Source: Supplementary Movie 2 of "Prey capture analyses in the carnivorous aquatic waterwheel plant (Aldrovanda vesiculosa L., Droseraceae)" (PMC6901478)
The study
The authors put live water fleas (Daphnia longicephala, 3 to 6 days old) in a small water-filled cuvette with a single snap-trap cut from an Australian ecotype of the plant, and film encounters at high speed. A trap has two convex lobes joined by a midrib, with infolded, toothed rims and touch-sensitive trigger hairs inside; foliar bristles stand beside it. The prey has a compound eye, a tail spine and long second antennae used for swimming.

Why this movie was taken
It is one of 14 recorded encounters, used to describe the movements of prey and trap. No stain or fluorescent marker; greyscale view through a horizontal stereomicroscope, single panel. Several animals may be in the cuvette, some out of focus. Recorded at 1,000 frames per second, played at 20; no clock is printed, and whether this file keeps every recorded frame is unsure. Scale bar 1 mm.

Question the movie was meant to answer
How do the water flea and the trap each move during an encounter, and what is the outcome for the animal?

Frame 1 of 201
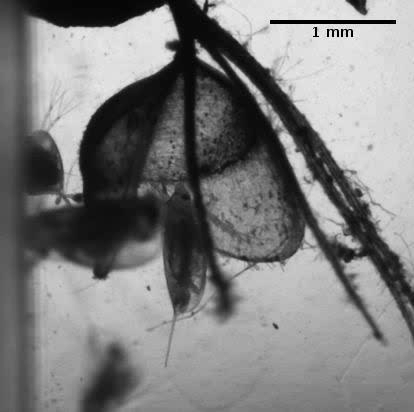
The Aldrovanda trap is set and open, and a water flea about 1 mm long is positioned head-first at its mouth. The two convex lobes stand apart on either side of the midrib, with the broad, thin far lobe lit through and dotted, probably by its glands. The flea's dark compound eye lies nearest the trap interior and its tail spine trails outward, but a single side view cannot show whether its head is already between the lobes or just in front of them. A foliar bristle crosses close to the animal, and other fleas, one blurred across the lower trap, share the cuvette.

From other work, a touch that bends a trigger hair inside the trap sets off an action potential. Motor cells beside the midrib then lose turgor, and together with released prestress this bends the midrib, which amplifies into lobe closure within tens of milliseconds. The toothed, infolded rims then help hold the prey, and slower narrowing seals a digestive cavity.

The encounter tests whether the flea's swimming strokes, driven by its second antennae, reach the hairs, and whether it can escape before the rims meet. No trap movement can be judged yet, and no hair contact is visible.

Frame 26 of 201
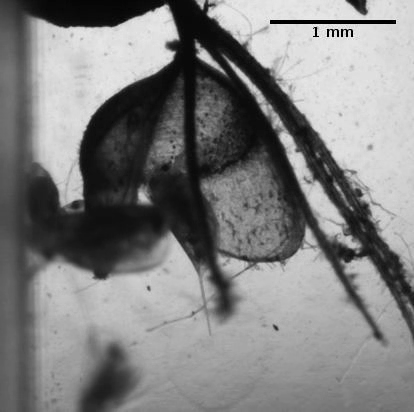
The flea drives itself head-first further toward, and probably into, the trap mouth with a stroke of its second antenna, but the trap stays set. A slender shaft ending in fine setae, almost certainly one antenna, stands out across the far lobe at first and sweeps back until it lies along the trunk by about frame 16–18. The animal's eye advances roughly a quarter of a millimetre toward the midrib over the same period, fastest at the start and almost stopping by the end, while the body tilts and the tail spine swings to the opposite side. The stroke is therefore already under way when the movie begins, and thrust gives way to drag-limited coasting, although contact with the trap could also brake it. The trunk also looks broader near the head, suggesting a roll about its long axis.

Both lobes and their rims keep their outline and separation, so no closure has begun. If every recorded frame is kept, this spans only about 25 ms. Either no trigger hair has been bent enough to fire the trap, or a stimulus came too late to show mechanically. The sweeping antenna is a good candidate for touching a hair, but contact remains unresolved. A neighbouring flea outside drifts away from the midrib level without apparent effect on the trap.

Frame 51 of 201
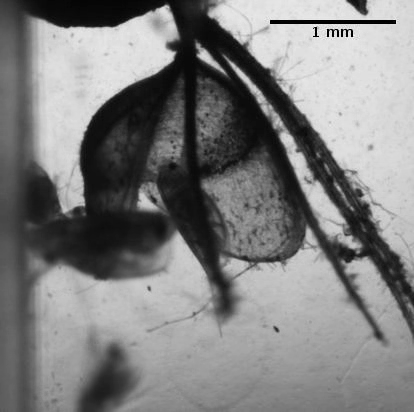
The flea has stopped driving deeper and is now mostly coasting and turning at the mouth, while the trap stays set. Its eye shifts only about 0.05 mm, sideways rather than toward the midrib, against a quarter of a millimetre in the previous interval. The trunk and tail spine swing the same way behind the foliar bristle. The outline near the head narrows and fine curved structures appear beside the trunk, probably antennal parts or the carapace edge, so the animal may still be rolling. Such a slow, smooth drift fits the pause between antennal strokes, with viscous drag using up the momentum.

Both lobes keep their curvature and gape, so the motor zone beside the midrib has not visibly fired. This makes effective trigger-hair bending during the earlier approach less likely, though a delayed response remains possible. A dark process uncovered beside the head could be an antenna or part of the trap; contact is not established. The neighbouring flea sinks slightly, which also fits passive descent between strokes.

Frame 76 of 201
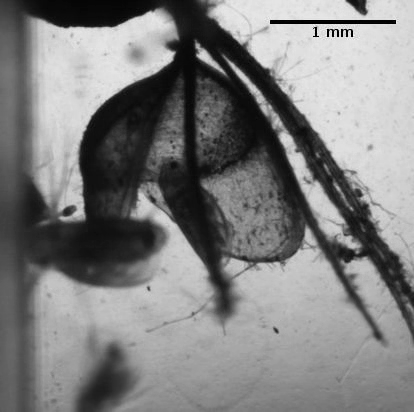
The focal flea is now almost at rest in the trap mouth, and the trap remains set. Its eye moves only about 0.01 mm, much less than in the last interval, and the trunk and tail spine nearly hold their angle. The earlier momentum has evidently been lost, probably to drag, with no new power stroke of the second antennae. Resting against a rim or lobe could also hold it there.

The dark process beside its head, now clearer as the blurred neighbour sinks, tapers back along the trunk and stays still. That suits an antenna at rest, though a trap structure is not excluded.

Both lobes keep their gape, so the midrib motor zone shows no mechanical response. A motionless animal bends hairs little, so the next stroke would be the likelier trigger. The neighbour descends smoothly by about 0.06 mm while backing slightly from the mouth, consistent with passive sinking.

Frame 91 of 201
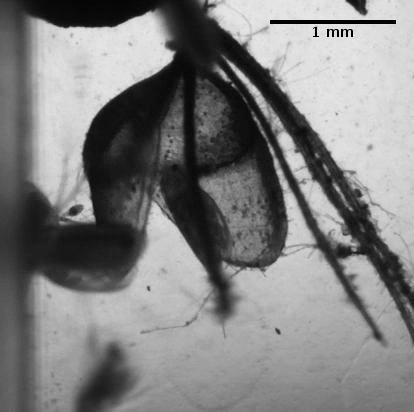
The trap has fired: after staying still to about frame 86, both lobes begin to swing inward by frame 89 and have accelerated by frame 91. Each free margin travels roughly 0.13 mm toward the flea while the stalk end barely moves, exposing the bristle behind the far lobe. That pattern fits rotation about the bending midrib, probably driven by turgor loss in its motor cells plus released prestress. If every frame is kept, the visible swing so far takes only about 5 ms.

The flea makes no visible stroke before the lobes start. Its eye and tail spine then shift by only about 0.02 mm, outward, in the last frames, and the process beside its head begins to move only as the lobes do. The earlier expectation that the next stroke would trigger closure is therefore not supported. Either the antennal stroke of the approach bent a hair and the response lagged by some 70 frames, or a small movement hidden by the bristle did so. The neighbour outside was already backing away with gathering speed before the lobes moved, so its retreat need not owe anything to water displaced by the trap.

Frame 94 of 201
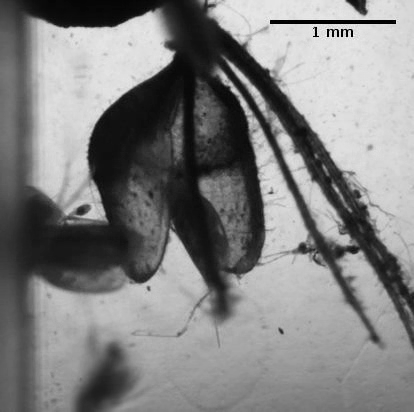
The trap is now in its fast closing swing, and the closing lobes shift the flea slightly outward as they converge on it. Both free margins sweep inward by another 0.17–0.19 mm in three frames, while the lobe bases near the stalk move far less. The far margin's pace is fairly even, slowing slightly. Both lobes stay convex outward as they rotate, which supports midrib bending as the driver rather than a curvature flip like that described for the Venus flytrap. Turgor loss in the motor cells is inferred, not seen.

The flea's eye and the tip of its tail spine both move about 0.08 mm away from the midrib in these three frames, so the whole animal is carried toward the opening. Head and tail move together and in step with the lobes, with no visible antennal stroke. That favours a passive push, probably by water squeezed from the narrowing cavity or by the lobes themselves, over an escape effort. The near rim sweeps across the flea's head region, so the animal likely lies between the lobes, although the rims have not met. The displacement is far smaller than its body, so closure outruns expulsion.

Particles tethered to the far lobe are dragged inward. A fine filament below the mouth bends outward at the same time, perhaps in the same outflow, though it may instead be moved by the trap or bristle it touches.

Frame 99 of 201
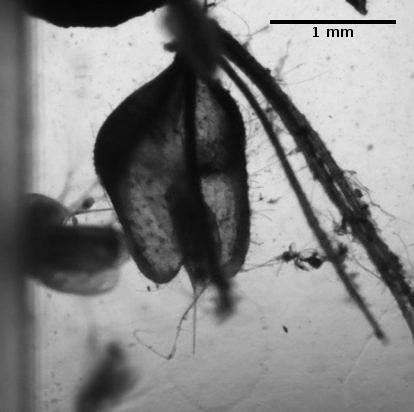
The trap keeps closing but is now braking, and it turns its prey while the outward push on the animal comes to an end. Each free margin advances a further 0.12–0.16 mm over five frames, roughly half the earlier pace or less, and slows most in the last two. Both lobes remain convex, so rotation about the bending midrib still fits. The slowing probably reflects spent prestress and turgor-driven bending, water squeezed from a narrowing gap, or resistance from the flea's body.

The flea's tail spine swings about 0.2 mm toward the near lobe and its tip slides another 0.06 mm outward, reaching its farthest point near frame 98. The total outward shift since the lobes started is about 0.15 mm. The tail's swing follows the far lobe's motion and slows with it, suggesting a passive push by rim or water rather than an antennal stroke. The flea's head is too shaded by the near lobe and bristle to follow. Its head and trunk are now probably between the lobes, with the tail spine projecting through the gap. The rims have not visibly met. The fine filament is bent further outward, consistent with continuing outflow or with being moved by the rims.

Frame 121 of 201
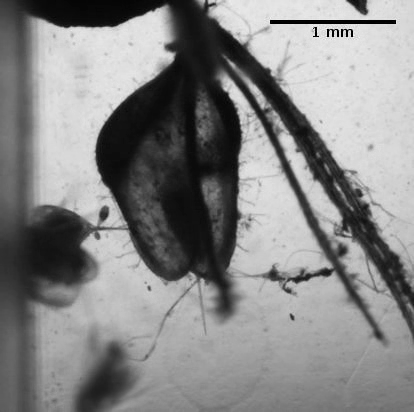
The trap has almost finished its rapid closure, and the flea, enclosed except for its tail spine, now moves inward instead of outward. Each free margin gains only about 0.1 mm over 22 frames, mostly before frame 110, then creeps. The rims nearly meet around the flea's rear, probably because the bending midrib has spent its stored energy and the trapped body and water resist further narrowing.

The spine withdraws by roughly 0.17 mm in two steps: about 0.1 mm by frame 110, a pause, then a second pull starting near frame 118. The first step may be recoil as the outward push fades. The second coincides with the trunk shifting about 0.1 mm toward the near lobe while the lobes hardly move. A stop-and-start movement does not follow the lobes' steady slowing, so passive pushing becomes a weaker explanation and a first struggle, perhaps an antennal stroke, a likelier one, although water flow could contribute. It does not carry the flea out.

Full rim contact is not resolvable in side view, and the slow narrowing known from other work (PMC7671111) cannot be judged over probably 22 ms.

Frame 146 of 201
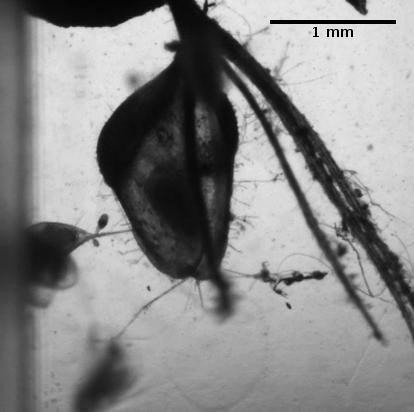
The trap completes the last part of its fast closure, and the flea is drawn further inside with little but its tail spine outside. The near rim advances roughly 0.1 mm, mostly before about frame 130, while the far margin creeps in by slightly less. The gap at the tip shrinks to a thin seam, so the "almost finished" creep noted before was not yet the end of closure. The decelerating motion fits leftover midrib bending working against body and water. It is probably too soon for the slow narrowing known from other work.

The exposed spine shortens by about 0.2 mm, nearly all before frame 130. It then rests for some 12 frames and starts to withdraw again near frame 143. The trunk's silhouette shifts about 0.1 mm toward the near lobe and looks broader, so the flea may be rolling as well as sliding deeper. A paler, finely striped arc shows beside its head through the lobe and changes shape as it turns, possibly an antenna with its setae, but no full beat can be followed. The renewed pull comes when the near rim is almost still, which favours struggling over squeezing, yet the animal gains no way out. The fine filament at the tip swings back toward the near lobe while the spine is drawn in.

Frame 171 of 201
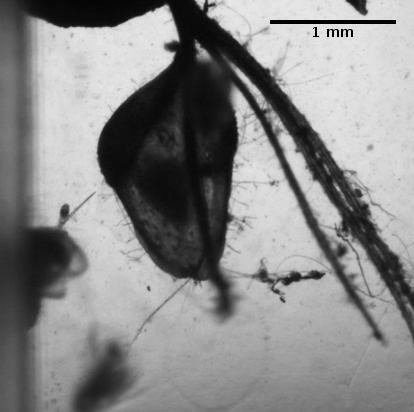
The trap has essentially stopped its fast closure, while the flea makes another inward move inside it. Both lobes keep their outline to within about 0.02 mm and the tip seam hardly changes, so the midrib's fast bending is probably spent. Over perhaps 25 ms, the slower narrowing known from other work cannot be seen.

The flea's trunk slides toward the trap's stalk end by roughly 0.1 mm, and most of the remaining spine outside, about 0.16 mm, disappears inward, leaving a short stub. Most of this happens in a pulse before about frame 154, after which the animal only creeps. With the lobes nearly still, squeezing explains a pulse poorly. A swimming stroke is likelier, though residual flow or a roll could contribute. Any stroke takes the flea deeper, not out. The fine filament below the mouth slowly droops away from the near lobe again, by about 0.1 mm, so its motion no longer follows the trap's and says little about flow.

A neighbour outside turns and withdraws its spine, which carries stalked bodies, probably epibionts, from beside the outer lobe without visible effect. A blurred object, probably another animal, crosses the trap's upper end, so the darkening there is not a lobe response.

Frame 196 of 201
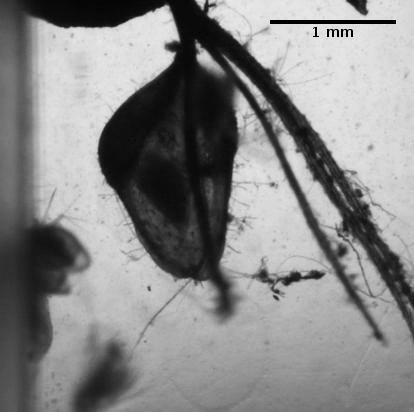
The trap now holds its closed posture, and the flea stays captured. Both lobes and the tip seam keep their outline to within about 0.01–0.02 mm, so fast midrib bending appears finished. Over perhaps 25 ms, the slower narrowing and sealing known from other work would not be expected to show.

The flea's trunk shifts only slightly inside the near lobe, its edge becoming a little sharper, much less than the slide seen before. It is probably coasting or pausing between efforts, or is hemmed in by the lobes. No antennal beat can be made out through the lobe, and no part of it visibly re-emerges. This is capture, not yet death or digestion.

The darkening at the trap's upper end shrinks, and from about frame 175 a faint shape comes out beside the far lobe, drifts along it and slowly fades, supporting the earlier reading of another animal passing. A free neighbour keeps turning, its spine swinging away while a jointed limb with fine setae, probably a second antenna, comes into view, without any trap response.

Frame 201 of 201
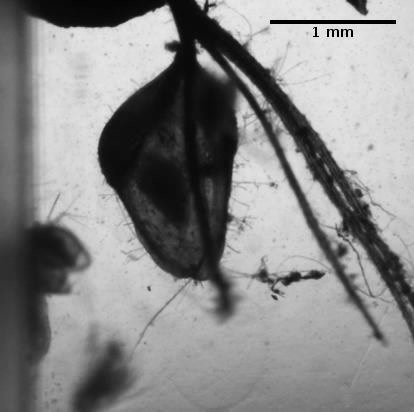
The trap stays closed and the flea stays captured, with no visible change in either over these last frames, probably only about 5 ms. Both lobes, the tip seam and the trunk's silhouette hold their positions, so the flea's earlier inward slide has not resumed. It is probably pausing between strokes or hemmed in by the lobes. The free neighbour makes only a slight turn, its fine setae tilting a little further, and the trap does not respond.

The encounter therefore ends in capture. The trap swung shut from about frame 87, covering roughly two-thirds to four-fifths of the margins' travel by frame 99, with a slowing tail to about frame 150. The flea made no visible escape stroke before it was enclosed. The closing lobes first shifted it outward by about 0.15 mm, and its later movements carried it deeper in pulses. Which hair contact fired the trap remains unseen, and the slow narrowing, sealing and digestion known from other work lie beyond this recording.

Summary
The Aldrovanda trap works as a touch-triggered spring. From other work, a bent trigger hair sets off an action potential and a rapid turgor change (PMC4846995); water displacement in cells along the midrib, with released elastic energy, bends the midrib and swings the lobes shut (PMC9330566). Here a water flea about 1 mm long moved head-first into the mouth of the open trap on a visible stroke of its second antenna, mostly before frame 26, then slowed and lay almost still by frame 76. The lobes began moving between frames 86 and 89, swung fastest around frames 91–94, braked by frame 99, and narrowed the gap with a slowing tail until about frame 150. They stayed convex while their bases moved least, which supports midrib bending; electrical signals and turgor were not seen. The flea made no visible escape stroke before enclosure. The closing trap shifted it outward by about 0.15 mm (frames 90–98); it then moved inward in pulses from about frame 99 to 154, going deeper, and was still captured at frame 201. If every recorded frame is kept, the main swing took roughly 10–13 ms, closure with its tail about 60 ms, and the movie about 200 ms.

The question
The movie answers the question partly. The trap's motion is clear: both lobes stay set to about frame 86, swing inward from about frame 87, cover roughly two-thirds to four-fifths of their travel by frame 99, and form a thin seam by frame 146. The flea's motion is clear outside the trap (frames 1–76), where it strokes, advances, turns and comes to rest, and during the swing, when its eye and tail spine shift outward together. Inside (frames 99–201) only its trunk silhouette and shrinking tail spine can be followed. Their stop-and-start movement favours struggling, but passive pushing is not excluded. The outcome within the recording is capture, with no escape by frame 201. The triggering hair contact, complete rim sealing, death and digestion are not shown, and absolute durations depend on whether frames were dropped.

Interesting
The trap fired when the flea was nearly still, some 60–70 frames after its main approach stroke. This could mean a lag after an earlier touch, summation of weak touches, or a hidden antennal movement. The delay from approach is clear, but its cause is uncertain. Deflecting single hairs while recording electrical potential and high-speed video would test it.

The flea moved inward in separate pulses (about frames 99–110, 118–130 and 143–154) with pauses between, while the lobes only slowed steadily. Forward-directed swimming may carry head-first prey deeper and so aid retention. Confidence is high for inward movement and moderate for active swimming. Comparing live with freshly killed fleas, viewed from two angles, would separate strokes from flow and squeezing.

The fast swing carried the flea outward by about 0.15 mm before it was enclosed. Water expelled through the gap may push prey toward escape, so closure must outrun its own outflow; pushing by the lobes could do the same. Confidence is high for the shift and low for its cause. A filament at the trap tip also bent outward, but it swung back with the flea's second pull and later drooped out again, so it is a poor flow marker. Particle tracking around empty and occupied traps would test it.

